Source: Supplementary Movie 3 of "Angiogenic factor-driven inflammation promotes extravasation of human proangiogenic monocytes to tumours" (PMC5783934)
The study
The authors ask how subsets of human blood monocytes leave vessels to enter tumours, using human tumour xenografts in mice and live imaging of monocytes on cultured human endothelial cells (HUVEC) under flow.

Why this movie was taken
It compares two monocyte subsets on endothelium in conventional inflammation. A HUVEC monolayer, the background, was stimulated with TNF (6 h in the general protocol). Mixed human monocytes were perfused over it at a shear representative of post-capillary venules. Grey is phase contrast; red is a fluorescent, non-blocking anti-CD16 antibody marking CD16+ monocytes; CD16- monocytes lack red. The authors' phase-contrast key: just-captured monocytes look bright, crawling cells on top of the layer have a grey to darker body with bright edges, and cells that have crossed beneath it look completely dark and flat. In the general protocol, monocytes enter after 1 min of recording, for 5 min, followed by wash buffer. Single zoomed panel, 15 s per frame, printed clock 0 to 29 min 30 s. Scale bar 20 µm.

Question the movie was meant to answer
What does each monocyte subset do on TNF-stimulated endothelium under flow, and do the subsets differ?

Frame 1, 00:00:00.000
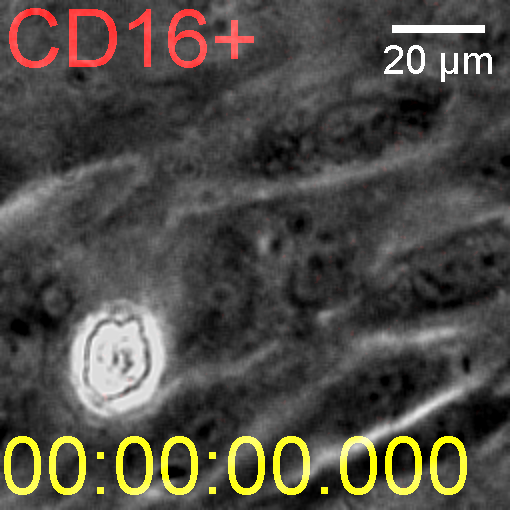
A TNF-inflamed venule wall is being modelled here by a HUVEC monolayer, with human monocytes about to be carried across it by flow. In other work, several hours of TNF makes endothelium display E-selectin, VCAM-1 and ICAM-1 and present chemokines. Selectins and VCAM-1 slow and capture monocytes, chemokines activate their integrins, and β2 integrins support crawling toward sites, usually junctions, where they can squeeze through. The experiment puts both subsets on the same endothelium. Classical CD16- monocytes are typically CCR2-rich and emigrate readily in inflammation, whereas CD16+ cells, many CX3CR1-rich, are known for patrolling the luminal surface, so capture, crawling and crossing could separate between them.

At time zero the endothelium appears confluent and at rest: elongated, flattened cells lie roughly parallel, with granules around their nuclei and no obvious gaps between them. No CD16+ monocyte has arrived, as the anti-CD16 signal amounts only to scattered background specks. One rounded, strongly refractile cell without clear CD16 label sits on the layer. Its brightness would fit a just-captured CD16- monocyte, but monocytes normally enter only after 1 min and its body is large, about 14 µm inside the halo, so it could instead be a rounded endothelial cell, dividing or detaching. Its later behaviour should help decide.

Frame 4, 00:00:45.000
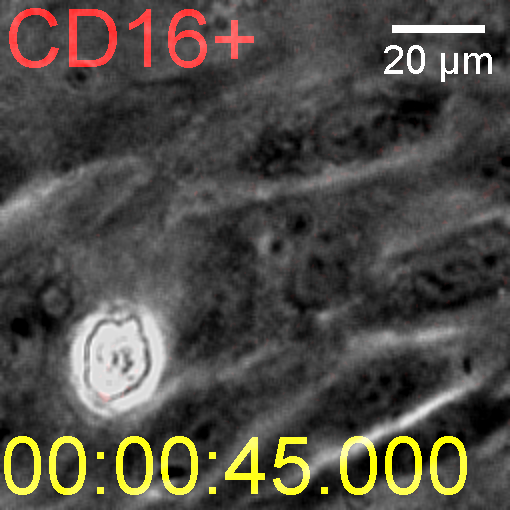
The endothelium is still waiting for monocytes. No new cell lands during these 45 s, as expected before perfusion reaches the chamber at about 1 min, and the elongated HUVEC keep their borders and alignment with no visible gap opening between them. This makes a useful baseline: six hours of TNF has presumably already changed which adhesion molecules the layer displays, and nothing here suggests that the layer is pulling apart on its own.

The rounded refractile cell neither moves, flattens nor extends a protrusion, and even the notch in its outline persists. A chemokine-activated monocyte often starts to spread or polarise within a minute or so, so this stillness leans slightly toward a rounded endothelial cell, though an arrested monocyte remains possible. The small spot of anti-CD16 channel signal at its edge becomes a little clearer, but it is too faint and local to mark a CD16+ cell; it could be autofluorescence or stuck label.

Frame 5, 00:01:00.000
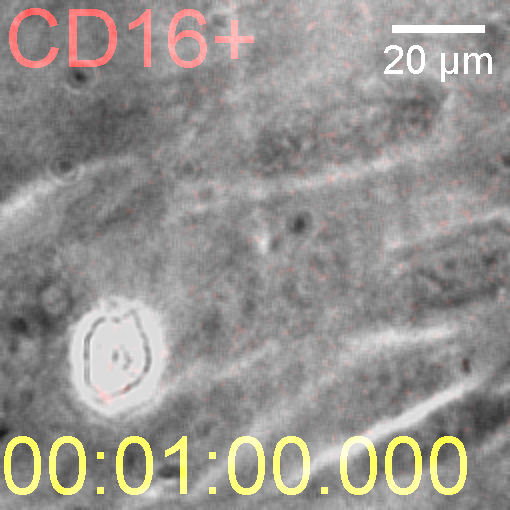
The endothelium still holds no newly captured monocyte, although the clock has now reached the point at which the protocol introduces them. The HUVEC keep their borders and alignment, and no gap opens. The whole field brightens and loses contrast at once, which reflects illumination, focus or the change of fluid rather than an endothelial response, since cells would not all flatten or swell identically within 15 s. That change could mark the switch to the monocyte suspension, but this is a guess.

The rounded cell stays anchored in place with its notch intact, so a full minute has passed without crawling or spreading. This again fits a rounded endothelial cell somewhat better than an activated monocyte. The anti-CD16 channel is slightly stronger at its edge, but faint speckle also rises across the layer, so the cell has not become convincingly CD16+. The subset comparison has yet to begin here.

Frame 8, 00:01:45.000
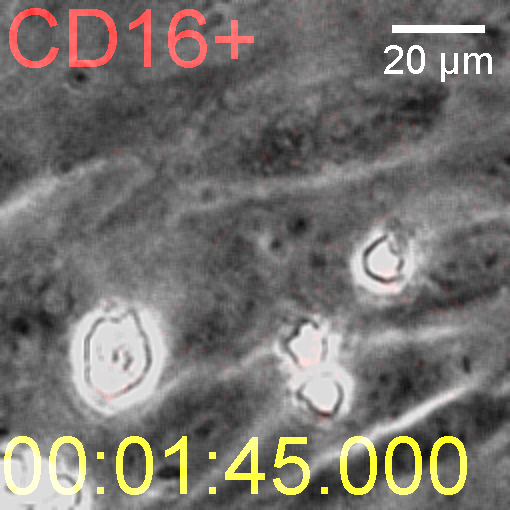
The inflamed endothelium has begun capturing monocytes. A bright clump settles at the edge of the field by 1:15. By 1:30 other cells carried past in the flow appear as smears while one round, bright cell has already stopped in the open field, and by 1:45 two more have arrested, one against the first and one apart from this pair. The first cell stays almost in place over 15 s, so it is firmly held rather than rolling freely. TNF-induced selectins and VCAM-1, followed by chemokine-triggered integrin activation, would explain such fast arrest, though none is visible here. Irregular, indented outlines suggest the newcomers are starting to ruffle, but all remain bright and on top of the layer.

None shows convincing anti-CD16 signal, only faint flecks, so they are provisionally CD16-, which is too few cells to compare subsets. Their bodies are about 8-9 µm wide, making the larger, still immobile cell even less likely to be a monocyte. The pair lies close to an endothelial border, a possible crossing site, but no gap is visible there.

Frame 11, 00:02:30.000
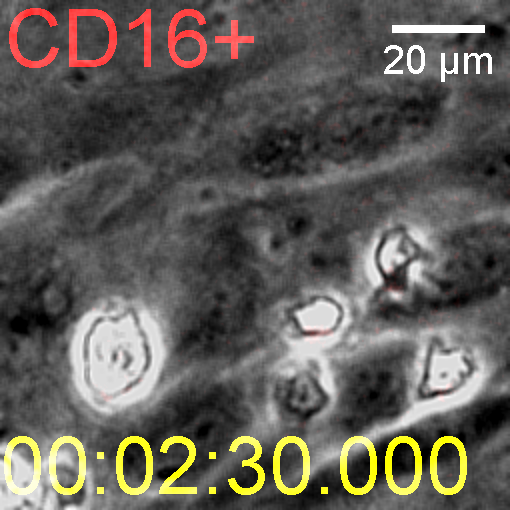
The captured monocytes are moving from arrest to active spreading and crawling, probably as chemokine signals and integrin engagement drive actin protrusion. The first-arrested cell, the lower of the touching pair, changes fastest: still bright and round at 2:00, it extends an edge by 2:15 and by 2:30 is a flattened, grey, granular body. This fits spreading on the layer; with bright edges remaining, it cannot yet be called crossed. The pair has also separated, its upper member staying bright while briefly pushing out and withdrawing a thin protrusion, as if probing the endothelium.

The lone monocyte, which arrested apart from the pair by 1:45, now combines a bright body with a dark foot growing from one side. It could be a lamella on the surface or the start of insertion beneath the endothelium; whether the dark part enlarges will tell. A fourth monocyte has arrested by 2:00 beside an endothelial border and become angular.

Anti-CD16 signal remains only faint rim flecks, also present on the unchanged large cell, so all four are still provisionally CD16-.

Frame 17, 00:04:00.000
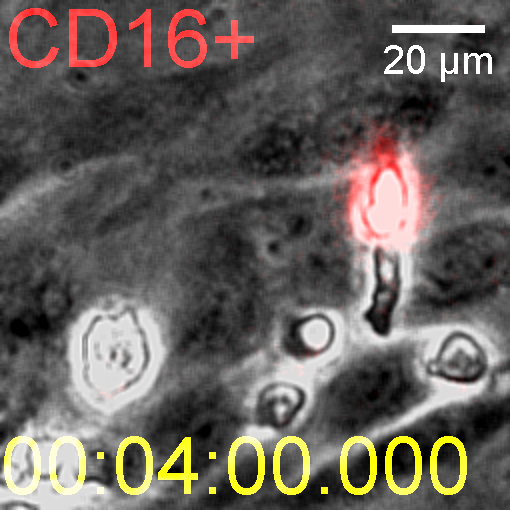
The first CD16+ monocyte now reaches the inflamed endothelium. A faint anti-CD16 haze at 3:45 becomes an intensely labelled, bright cell at 4:00, touching the rear of the lone monocyte. The haze may be the cell approaching out of focus, and the neighbour may have helped catch it. One frame cannot show whether it is firmly held, but its strong label makes the four earlier cells more securely CD16-.

Those CD16- cells are polarising. The lone monocyte stretches into a narrow body about 18 µm long, its dark foot advancing roughly 10 µm in 90 s toward an endothelial border. Actin-driven protrusion with integrin grip probably pulls it. The dark front could be inserting beneath the layer, but its outline and bright flanks do not show completed crossing. The upper pair member grows a similar dark foot, while the fourth cell turns greyer. The lower pair member, darkest around 3:00, regains a bright centre and clear rim, so its flattening was not sustained crossing.

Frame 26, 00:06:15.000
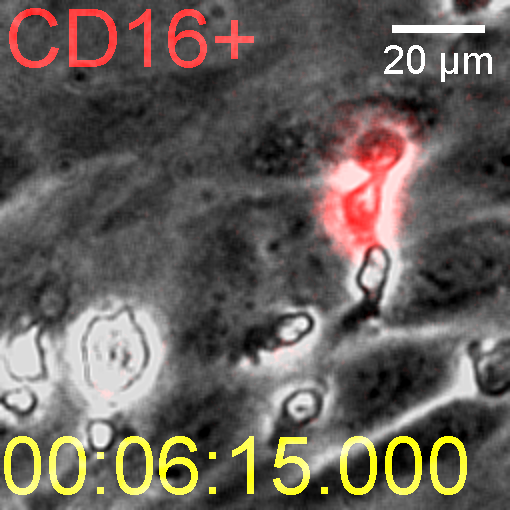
The CD16- monocytes appear to be moving from probing into early diapedesis. The dark feet on the lone cell and the upper pair member both shrank back by 4:30, so they were probably surface probes. From about 5:00 the lone cell sends out a new foot, roughly 10 µm long, flat, dark and without bright edges. It runs beside an endothelial border and joins a still-bright body through a narrow neck, which fits actin-driven insertion beneath the layer while the rear stays above. The upper pair member follows from 5:30 with a ragged dark process. The lower one rounds up, then grows a small foot, and the fourth crawls away. Neither of the two inserting cells has completed crossing.

The CD16+ monocyte is firmly captured, having held its place for over two minutes. Its profile becomes two labelled lobes about 24 µm long overall, either one constricted, elongating cell or two overlapping cells; both lobes still have bright centres at 6:00 and are only starting to grey, so they sit above. Near the unchanged large cell, unlabelled monocytes have crawled up from the clump captured earlier at the field edge, so they are probably not fresh arrivals from the flow.

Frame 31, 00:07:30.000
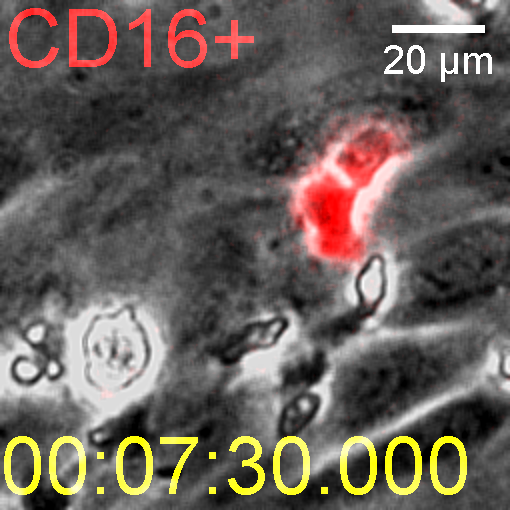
The CD16- monocytes are pushing further into diapedesis, several at once. The lone cell's dark foot lengthens to about 13 µm while its bright body narrows but stays above. This foot persists and smooths out instead of retracting, which strengthens the case for insertion beneath the endothelium. The upper pair member draws its bright body into a thin, grey, elongated form behind its dark front. The lower one grows a new dark process from about 6:45, opposite its earlier small foot and toward the border where the lone cell is inserting, perhaps a shared permissive site. A small monocyte below the large, unchanged cell converts fastest, leaving only a bright bead behind a dark, flat body. None has clearly finished.

The CD16+ profile remains held. Its lower lobe loses its bright centre from about 6:30, becomes as dark as the CD16- feet and shifts about 7 µm, with a bright edge along one side. That could be thin spreading and slow crawling on the surface or early insertion; darkness alone does not decide, and whether it stays dark will matter. A sharper boundary between the lobes now slightly favours two cells, the upper one still grey and bright-edged.

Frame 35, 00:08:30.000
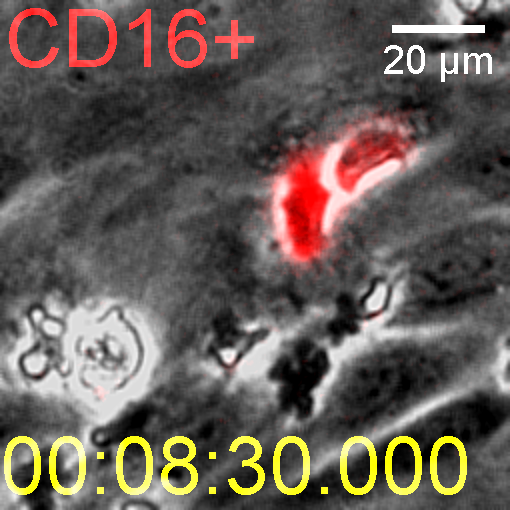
The CD16- monocytes now have much of their volume beneath the endothelium, but none has clearly finished crossing. The lower pair member leads: its granular body shrinks to a small bright bead by 8:00 while the rest becomes dark, flat and lobed, about 13 µm across, beside the endothelial border. The bead darkens at 8:30 but remains as a small knob, so one dark frame is not enough to call transfer complete. Such lobes fit lamellipodia spreading beneath the endothelium, probably as actin contraction squeezes the rear through. The small monocyte below the large cell also keeps a bead.

The lone cell's bright body shortens while dark lobes grow at its neck, so its transfer continues. The upper pair member is less direct: its earlier dark front becomes a bright tip, and a new dark lobe appears at its side from 8:15, suggesting it changed its insertion point. The large rounded cell, unchanged until 7:30, coarsens inside and indents its outline from 7:45.

The CD16+ profile now reads more firmly as two touching cells. The upper one is grey and bright-edged. The lower one elongates and shifts roughly 5 µm away from the transmigrating cells, which fits crawling, but its body is wholly dark, so insertion is not excluded.

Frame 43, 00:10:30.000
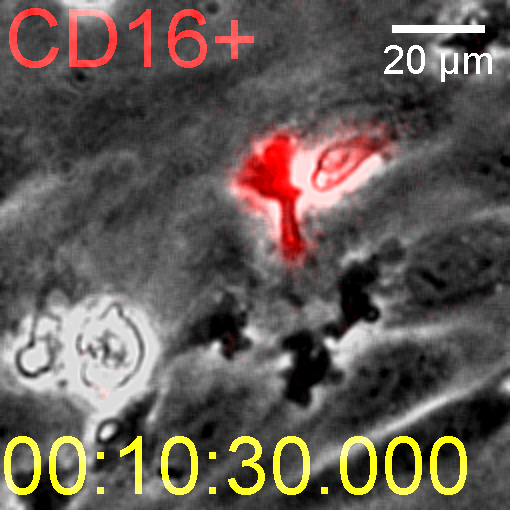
Three CD16- monocytes now appear to finish diapedesis, all near the same endothelial border. The lower pair member keeps a small light-centred bead until 9:45, shows it faintly at 10:15, and is wholly dark by 10:30, about three and a half minutes after its foot appeared at 6:45. The lone cell empties its body through the neck, leaving a bright bead at 9:15 and only a small dark knob by 10:30, over five minutes from its foot at 5:00. The upper member loses its bright outline by 10:15 and is now dark and lobed. No hole remains visible, which fits endothelium closing tightly around passing cells. The small monocyte below the large cell keeps its bead, so it has stalled.

The CD16+ monocytes remain distinct. The lower one widens into a lobed front advancing about 10 µm away from the crossing cells, while its rear tip stays put and stretches into a 13 µm tail, probably through persistent adhesion there. Its front is as dark as the crossed CD16- cells, which also have bright borders, so phase contrast alone cannot place it above or below; its steady displacement merely fits crawling. Its neighbour contracts and brightens, still above.

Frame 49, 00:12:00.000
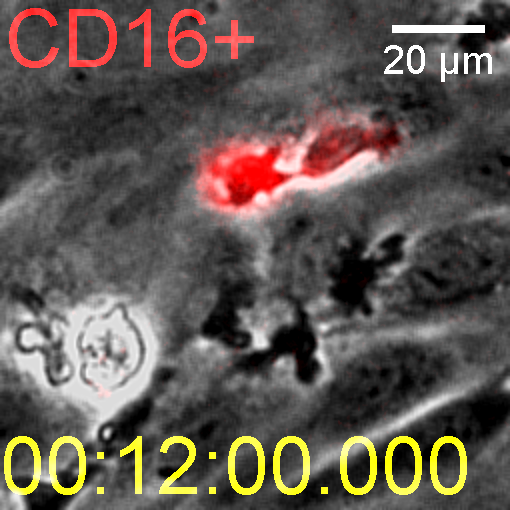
The two subsets are now moving differently: crossed CD16- monocytes remodel close to where they went under, while the leading CD16+ monocyte travels away. This lower CD16+ cell holds its tail until about 11:15, then pulls it in within roughly 30 s as its body moves about 8 µm further from the crossing site. Such release probably reflects rear actomyosin contraction overcoming integrin adhesion; tail and body withdraw together, so the tail was not a lasting insertion. Its body is still as dark as the crossed cells, so travel and tail release favour surface crawling more than its appearance does. Its neighbour loses its bright centre by 11:15 and flattens to about 22 µm alongside an endothelial border. It stays grey with a bright flank, so spreading on the surface fits better than crossing, though its darker body deserves watching.

The three crossed CD16- cells stay dark and keep remodelling. The lone one's residual knob, dark since about 10:45, shrinks, and another grows a branch of about 10 µm, fitting subendothelial lamellipodia. One has a small ring at its edge, possibly a remnant still above. The unlabelled monocyte beside the large cell extends new processes, while the one below keeps its bead.

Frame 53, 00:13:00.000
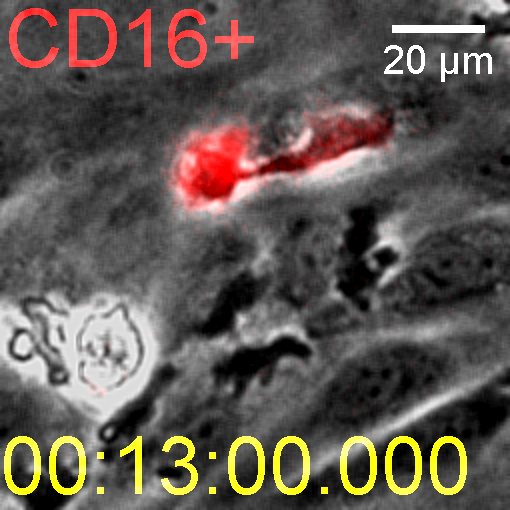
The CD16+ monocytes keep moving over the endothelium, while the crossed CD16- cells remodel beneath it. The leading CD16+ cell moves about 7 µm further from the crossing site and rounds up. By 12:30 a thin labelled strand links it to its neighbour, and by 13:00 the strand's near-neighbour half has thickened into a dark taper. It could be a stretched tail, still adherent and not yet released, or a process the neighbour extends as it follows, its far end drawing in slightly. The link again leaves room for one dumbbell-shaped cell. The darker, flatter neighbour keeps bright flanks, so surface spreading still fits better than crossing, though the taper could hide an insertion.

Among the CD16- cells, one loses its edge ring by 12:45 and becomes a smooth dark spindle, supporting completed transfer. Another trades its branches for a more compact, elongated form. The third pushes out a new lobe of roughly 8 µm while its older branch shrinks to a bright-rimmed knob, perhaps a part still above. The stalled monocyte below the large cell keeps its bead.

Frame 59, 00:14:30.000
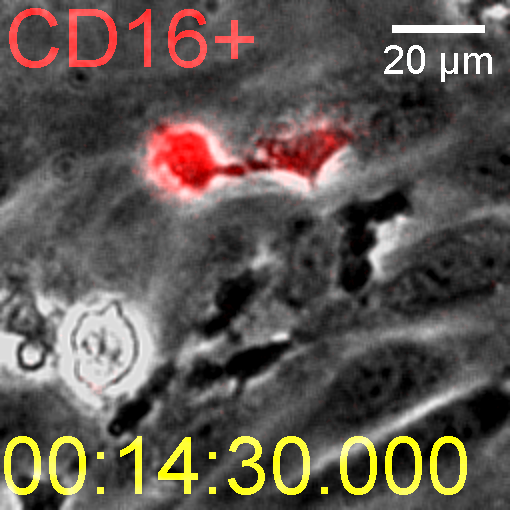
The CD16+ monocytes keep crawling on the endothelium, now as a coupled pair. The leader advances about 7 µm in 90 s, and its neighbour follows at similar speed, pulling in its far end while the labelled strand between them persists. Matching movement suggests a mechanical link, either an adherent tail or a single dumbbell-shaped cell. The leader's body lightens and shows a bright-centred bulge around 14:00, so its earlier darkness is reversing, which supports a position above. The dark taper flagged earlier does not stay as a fixed foot but is taken into the moving body, which argues against insertion. The neighbour is darker and ragged, but its bright flank and trailing spike fit retraction on the surface.

Beneath the layer, the crossed CD16- cells explore with little net travel. One absorbs its bright-rimmed knob by about 13:30 and extends a new branch of roughly 12 µm. Another smooths into a spindle with a thinner extension. The monocyte I called stalled was only slow: its bead shrinks and darkens, so it is close to completing transfer. The unlabelled cell beside the large rounded one becomes partly dark and granular behind a bright bead, possibly beginning insertion.

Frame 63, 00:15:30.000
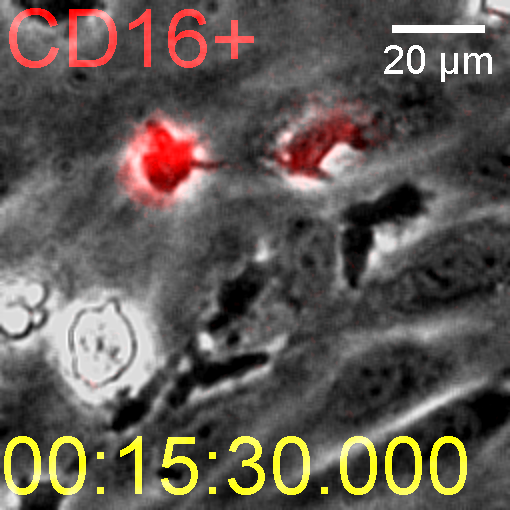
The CD16+ link now breaks, showing that these are two cells and that the strand was mainly the leader's trailing tail. The strand parts from the neighbour around 15:00, then thins and shortens to about 5 µm behind the leader, which advances roughly 4 µm. The rear adhesion has probably released. The neighbour draws back the end that had faced the leader and curls, so its following was temporary. It keeps a bright flank, still favouring a position on the surface.

Among the CD16- monocytes, the slow one below the large cell loses its bead and becomes wholly dark, the fourth apparent crossing. The unlabelled monocyte beside the large cell does the opposite: its dark, granular part rounds into a bright body by 15:00, then bulges into several bright lobes. The insertion I suggested is therefore not supported; contractile, bleb-like retraction on the surface fits better, and shows that capture does not commit a CD16- cell to crossing. The earlier crossers stay dark, one spindle sliding about 5 µm.

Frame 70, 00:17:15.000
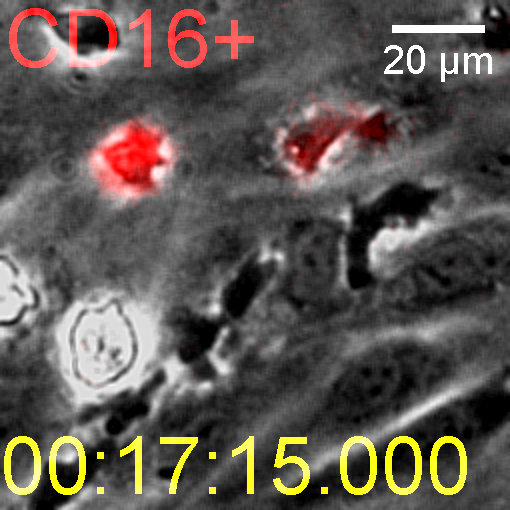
The CD16+ leader finishes detaching its rear and keeps crawling over the endothelium. It advances about 7 µm, while its trailing strand shortens to a stub by about 16:00, lingers, and is nearly absorbed by 17:15. A tail that retracts and travels with the body supports surface adhesion rather than insertion, although the body is again very dark at 16:15-17:00.

The other CD16+ monocyte uncurls and extends a dark lobe away from the leader, reaching about 25 µm in length. It is repolarising independently, but its bright flank has thinned and a narrow waist has formed. Early insertion of that lobe is possible; surface crawling still fits better because bright edges remain.

The crossed CD16- cells keep remodelling with little net travel, probably through actin protrusion and contraction against the substrate. One long spindle collapses into a compact dark body with bright-edged fragments, the slow crosser branches, and the bent cell smooths into a continuous arch. The unlabelled monocyte beside the large cell loses its separate lobes but stays bright, so it remains uncrossed after its blebbing. Another unlabelled monocyte has moved in from the field edge, mostly dark with a bright flank.

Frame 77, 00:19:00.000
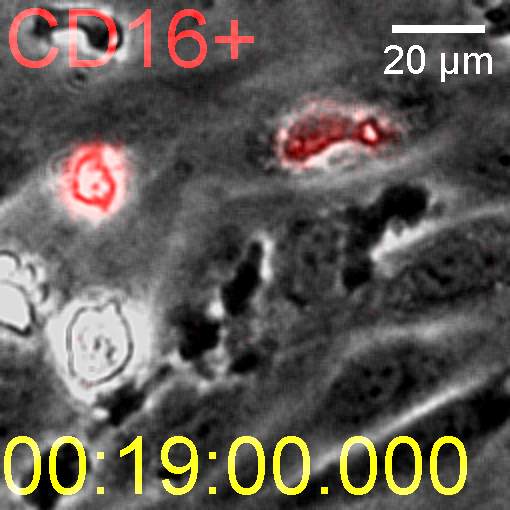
The CD16+ monocytes keep to the endothelial surface, and the case for insertion weakens. The leader crawls about 10 µm further, its ruffled body narrowing until, between 18:45 and 19:00, it becomes compact with a bright centre. Its body had been mostly dark since about 7:00, so this rapid return to a tall, refractile shape is the strongest sign yet that it was spread thin on top rather than beneath; return from below is possible but less likely. It probably rounds up as contraction outweighs spreading or some adhesions release; whether it re-spreads or detaches remains to be seen. The other CD16+ cell hardly travels. The dark lobe I suspected of inserting brightens into a bead by 18:30, the waist fills in, and the cell becomes a smooth crescent with a bright flank, so that lobe more likely stayed on top.

Beneath the layer, the crossed CD16- cells remodel locally: the arch breaks into rounded lobes, the slow crosser becomes compact, and a small dark lobe emerges beside the compact body nearby. The unlabelled monocyte beside the large cell blebs again by 19:00, still bright, supporting continued contractile activity without crossing.

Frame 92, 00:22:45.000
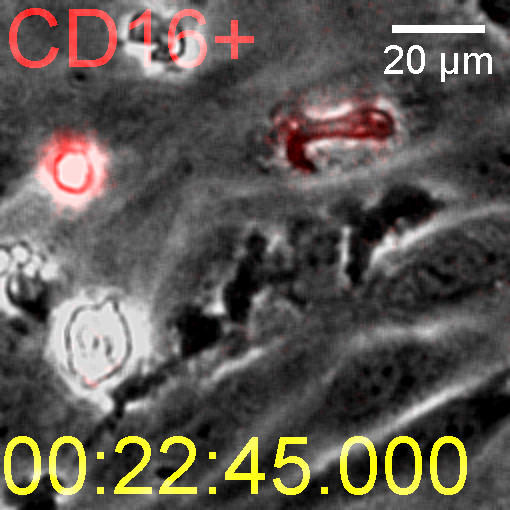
The CD16+ monocytes remain on the endothelium, but the leader almost stops. It becomes smooth, round and bright-centred by 19:30 and moves only about 5 µm in nearly four minutes, against 10 µm in the previous 105 s. Contraction or loss of front protrusion probably slows it, yet enough adhesion remains to hold it against flow. The other CD16+ cell shortens until about 21:00, stretches into a bar, and by 22:45 has bulbous ends and a hooked dark foot pointing toward the crossing zone. The foot could be probing or early insertion; the bright-edged body remains above.

The crossed CD16- cells stay dark and rearrange locally, the slow crosser lengthening along an endothelial border. Late on, the unlabelled monocyte beside the large cell turns partly dark below bright blebs, but its earlier reversal cautions against calling this crossing. The unlabelled monocyte near the field edge moves roughly 15 µm while switching between dark (around 20:00 and 21:15-22:00) and bright-edged (by 22:45). It therefore probably crawls on the surface, so crawling is not exclusive to CD16+ cells.

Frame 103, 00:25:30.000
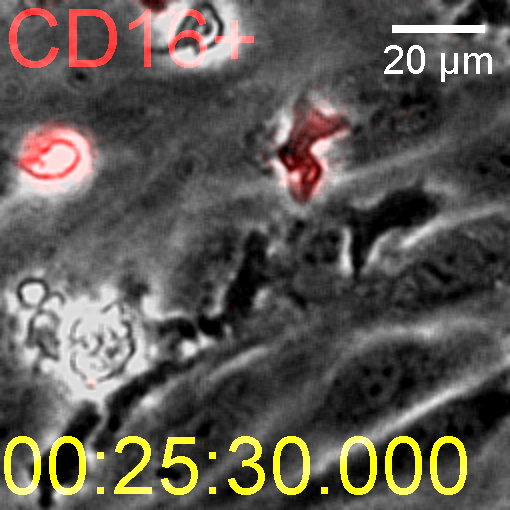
The CD16+ monocytes stay on the endothelium, and the suspected insertion is not supported. The hooked foot of the non-leader gains a bright centre and rim by 25:30 while the cell's far end retracts about 9 µm, so the cell is repolarising toward the crossing zone on the surface. The leader remains bright and slow, moving about 4 µm and forming a small pointed end. Another CD16+ cell just enters the field edge, too little to judge.

CD16- cells again show that darkening can reverse. The monocyte beside the large cell darkens until about 24:00, then turns grey and bright-edged as its blebs merge. The surface crawler goes dark once more around 23:45–24:00, then regains bright edges, fitting transient flattening or abandoned insertion.

Below, crossed cells elongate along the endothelial border, where another dark, flat cell appears late, perhaps guided by junctions or matrix. The large rounded cell crumples its outline from about 25:00, more strongly than its slight indentation after 7:45, so it is contractile or perhaps dying; its identity remains open.

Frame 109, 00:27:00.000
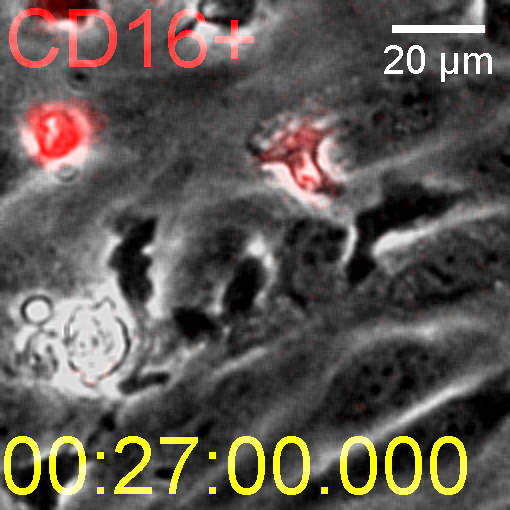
The CD16- monocytes beneath the endothelium become more mobile, and one probably squeezes past the large rounded cell. The spindle along the endothelial border shortens from about 28 to 10 µm, mostly after 26:00, while a dark, lobed body on the large cell's other side grows from a small patch to roughly 18 µm. A curved grey strand skirts the large cell between them by 26:45, so this may be one monocyte pulling its rear toward a new front; two cells remain possible. Nearby crossed cells draw in their lobes and compact, staying dark.

The CD16+ monocytes remain above. The leader moves about 5 µm and its bright centre shrinks from 26:30, suggesting renewed spreading. The other keeps a bright-edged front toward the crossing zone and a ragged, fibrous rear, fitting surface crawling. The newcomer enters further, darkly labelled but partly out of view.

The large cell regains a smoother outline, so its crumpling was not progressive collapse. The blebbing monocyte beside it has not crossed.

